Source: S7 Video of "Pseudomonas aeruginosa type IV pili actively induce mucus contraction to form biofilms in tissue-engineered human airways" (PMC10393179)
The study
The authors grow primary human bronchial epithelial cells as a tube in a collagen/Matrigel gel ("AirGel"), with an air–liquid interface and secreted mucus. They infect the lumen with the bacterium Pseudomonas aeruginosa and film how bacteria and mucus behave, comparing wild type with mutants.

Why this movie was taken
It shows the ΔpilA mutant of strain PAO1, which lacks type Iv pili (retractile surface filaments). Bacteria are orange (constitutive mScarlet); mucus is green (fluorescein-labelled jacalin, a lectin that binds glycans). Single merged panel, spinning disk confocal time-lapse. The printed clock runs from 295 to 325 min, presumably after inoculation; 7 frames, so about 5 min apart if evenly spaced. Scale bar 50 µm. The caption does not say whether frames are single planes or projections, and yellow areas where the colours overlap are not identified.

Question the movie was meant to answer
How are bacteria without type IV pili arranged relative to the mucus, and how do the positions and arrangement of bacteria and mucus compare over time?

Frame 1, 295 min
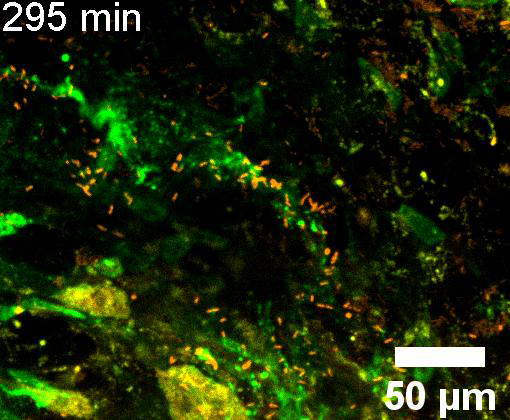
In this human airway tube, the bronchial epithelium faces an air-filled lumen and coats it with secreted mucus. In airways generally, goblet cells release mucins, which swell into a hydrated gel that traps inhaled microbes, and beating cilia carry the gel away. *P. aeruginosa* can exploit that gel as a place to settle and grow into biofilm. Wild-type cells extend type IV pili, attach them to a surface and retract them with force, so pili could draw bacteria together or tug on the mucus itself. ΔpilA lacks the major pilin but should still have its flagellum, so the movie asks what arrangement arises without pilus pulling.

At about five hours, the mucus, reported by jacalin, forms an irregular branching strand with diffuse, patchy material around it rather than one compact mass. The mScarlet-labelled bacteria are mostly resolvable as single rods or small groups. Many lie along the strand, with a denser cluster midway, so they can associate with mucus without pili, yet others sit in jacalin-poor areas and thick stretches of mucus carry few. The large bodies with both signals are probably epithelial or shed cells, not bacterial aggregates. One frame cannot distinguish binding from passive trapping, or show whether the mucus is moving.

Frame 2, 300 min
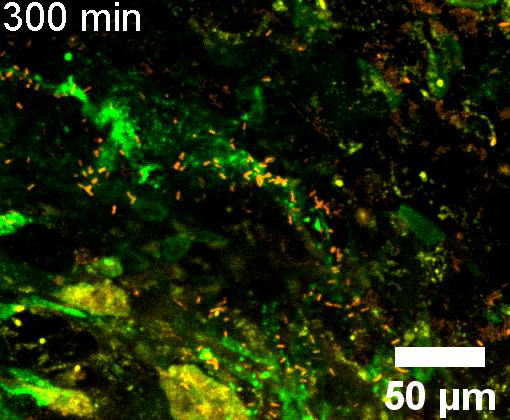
The mucus strand creeps a few micrometres sideways over the underlying tissue in these five minutes, carrying its bacteria along. The large cell-like bodies and several bright particles keep their positions, so this is not whole-field drift. The movement is already uneven: the thick upper part shifts just under 2 µm, the scattered rods beside it about 1.5 µm, and the dense cluster midway along the strand about 3 µm. Both groups largely keep their internal layout. These rods are therefore probably held by the gel, or by faintly labelled mucus around it. Slow flow, ciliary beating or gel relaxation could drive the shift; the frames do not say which.

Other ΔpilA cells are less fixed: a lone rod in the mucus-poor area above the large lower cell now has close neighbours, while a few isolated rods elsewhere have gone. Swimming or movement through the focal plane could explain this; five minutes is short for division alone. The strand keeps its branched, open form and does not visibly contract.

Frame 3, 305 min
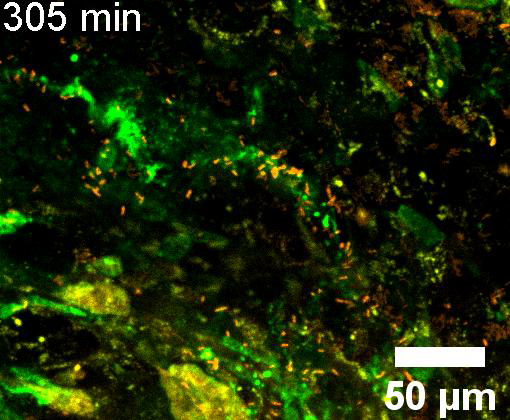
The mucus strand now moves faster and more unevenly, so it is being deformed as well as carried. Its thick upper part advances about 4 µm, whereas the dense bacterial cluster midway along it travels roughly 8–9 µm, swinging away from the large lower cells, and the gap between them widens by about 3 µm. Mucus droplets beyond the cluster move only about 5 µm, so the pull is strongest mid-strand. The large cell-like bodies and nearby bright particles stay put, so the tissue is not shifting as a whole. This looks like a soft gel pulled or sheared by local flow or ciliary beating, though neither driver is visible.

The ΔpilA cells in the cluster keep nearly the same arrangement throughout, which strengthens the case that the gel holds them. Even rods in the mucus-poor area below the strand shift by about 5–6 µm, probably in faintly labelled mucus or moving fluid. The gel moves without drawing bacteria together: the cluster gains no obvious compactness, and the strand stretches locally instead of contracting.

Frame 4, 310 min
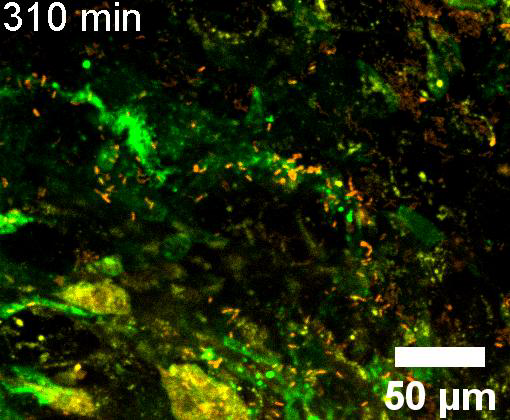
The mucus now flows faster at its thick upper part, about 7 µm in five minutes against 3 µm before, while the midway bacterial cluster keeps its pace at about 10 µm. Material further along the strand travels about 11–13 µm, so the strand is still stretching along its direction of travel. The cell-like bodies stay put. A mucus speck with a rod beside it slides about 9 µm away from a stationary jacalin-positive structure, which suggests a mobile layer passing over fixed tissue.

The ΔpilA cells largely travel as passengers: the scattered group beside the thick part moves about 6 µm with its spacing nearly preserved, and the cluster remains loose. A nearby rod turns as it moves, as local shear or its own motility could cause. Rods further along now form a tight hook, but much of the apparent crowding there is mucus passing over fixed fluorescent material. Transport therefore continues without general gathering of bacteria or mucus contraction; its driver remains unseen.

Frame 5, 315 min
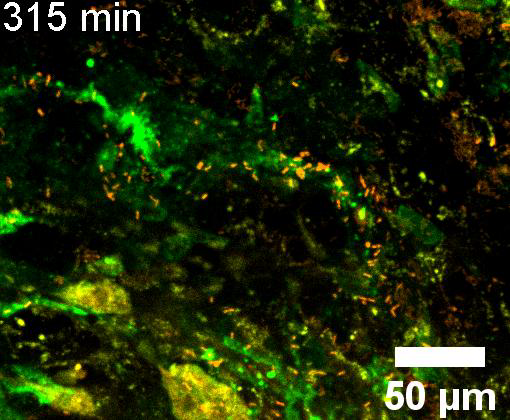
The mucus slows to about half its previous pace, but the gel is still being sheared. The thick upper part of the strand advances about 2.5 µm, the midway bacterial cluster 4–5 µm, and mucus droplets further along about 7 µm, while the large cell-like bodies stay put. Slowing along the whole strand with the same gradient suggests that one drive, perhaps flow or ciliary beating, has weakened.

The ΔpilA cells are still mostly passengers: the cluster keeps its internal layout, and the scattered group beside the thick part moves about 3 µm. The hook of rods noted at 310 min has opened into separate rods, and a crowded group above it has spread out, so that clustering was temporary. A mucus droplet now overlies a fixed, bacteria-channel-bright spot, which probably explains its new double signal.

Away from the strand, one faint, mottled mScarlet patch disappears and another appears about 40 µm away. These could be swimming or drifting bacteria, or material crossing the focal plane; one interval cannot show whether they are the same patch.

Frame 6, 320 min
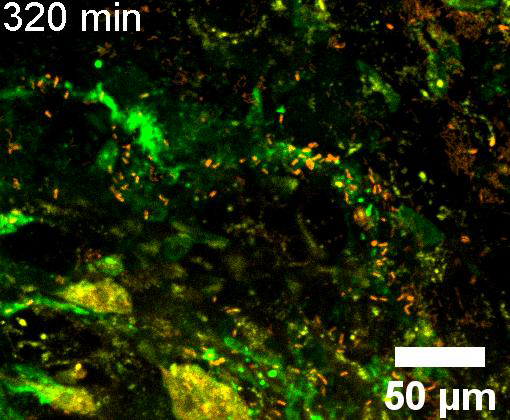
The mucus speeds up again along the upper strand, and the midway cluster changes course. The thick upper part travels about 4 µm in five minutes and the cluster about 7 µm, both over one and a half times their previous pace, while droplets further along slow to about 5 µm and several rods beyond them cover about 4 µm. The cluster now swings away from the large lower cells as well as forward, so the strand bends: its gap to the thick part barely changes although the two move at different speeds and in different directions. One drive rising or falling everywhere would not speed one stretch while slowing another, so pull and resistance have probably been redistributed within an elastic gel, or the local flow has changed. Epithelial-looking bodies remain fixed.

The ΔpilA cells still ride along. The cluster and the scattered group beside the thick part largely preserve their spacing, and the mucus speck and its rod travel together. The droplet has slid off the bacteria-channel-bright spot, leaving it behind, which confirms that their double signal was temporary overlap. A few rods appear in jacalin-poor areas, by swimming or by entering focus. Neither gel nor bacteria gather into a compact mass.

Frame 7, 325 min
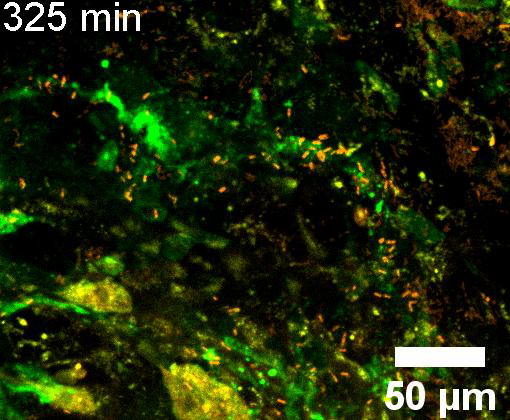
The mucus keeps the motion it had in the previous interval. The midway cluster and its gel travel about 7 µm, still swinging away from the large epithelial-looking bodies below, while the thick upper strand moves about 4 µm and rods and droplets further along about 3–6 µm. The gap between thick part and cluster widens slightly again, by about 2 µm. The bodies stay fixed, so local flow, ciliary beating or elastic recoil remain possible drivers.

The ΔpilA rods in the cluster keep their spacing and orientations, and the mucus speck still travels with its rod. The cluster's leading rods now overlap a stationary bright structure, so apparent crowding there is not aggregation. A faint spot near the thick part sharpens into a rod, probably entering focus.

Over 30 minutes, the bacteria have mostly moved with the mucus as loosely dispersed passengers, without contracting it. That fits a need for type IV pili to gather the gel, but only the wild-type comparison can show it.

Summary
The airway epithelium carries a lumenal layer of secreted mucus, a soft gel that can trap bacteria and pass on forces from flow or cilia. Wild-type *P. aeruginosa* could add pulling forces of its own through retracting pili; ΔpilA cells cannot.

At 295 min the jacalin-labelled mucus is an open, branching strand with ΔpilA rods scattered along and around it. From 295 to 325 min the gel slides past stationary epithelial-looking bodies. Its thick upper part travels about 20 µm, and the midway bacterial cluster and the mucus droplets beyond it almost 40 µm. Part of that difference is bending, as the cluster swings away from the large lower cells, and part is stretch: the gap between thick part and cluster widens by about 10 µm. Motion is uneven throughout: fastest between 305 and 310 min, about half that by 315 min, then steady at an intermediate pace in the upper strand and cluster to 325 min.

Rods in the cluster mostly keep their spacing while riding along, so the gel or its surrounding fluid probably carries them. The driver stays unseen.

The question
Bacteria without type IV pili remain mostly single rods or loose groups. Many lie on or beside the mucus, others in jacalin-poor areas, and the thickest mucus carries few. Association is therefore partial. The two move together: the cluster and nearby mucus shift alike from 295 through 305 and 310 to 325 min, without the strand contracting or the bacteria compacting. Brief crowding, such as the hook of rods at 310 min, has opened by 315 min.

The movie answers the descriptive question fairly clearly for this field, but the mechanism only partly. It contains no wild type, uninfected mucus or earlier times. In the study's companion wild-type movie, bacteria densely coat compact mucus masses and the largest visibly shortens, which supports a role for pili; but that recording starts later, at 6 h 10 min, in another field. The overlapping signals and focal depth here are uncertain.

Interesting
1. Mucus beside the large lower cell barely moves: a droplet there shifts only about 4 µm in 30 min. Some gel may be anchored to the epithelium, or lie in another plane. The difference in motion is clear, its cause uncertain. Z-stacks with a membrane label and tracer beads would map it.

2. The mobile mucus averages only about 1 µm/min, far slower than mucociliary transport, about 9.5 mm/min in warm, humidified sheep trachea [PMC7966670]. Weak or uncoordinated cilia, or slow relaxation of tethered gel, could explain this. In the companion uninfected movie the mucus hardly shifts or deforms in 24 min, so this drift is not present in every tube; one field cannot tie it to infection. I am confident of the speed, not the cause. Imaging cilia at high speed, stopping them, and filming more uninfected tubes would separate these.

3. Faint, mottled mScarlet patches come and go away from the strand; one appears at 315 min and persists to 325 min. They could be swimming bacteria blurred by exposure, a layer near another focal plane, or fluorescent debris. My confidence is low. Subsecond z-stacks and a ΔpilA mutant also lacking its flagellum would test this.

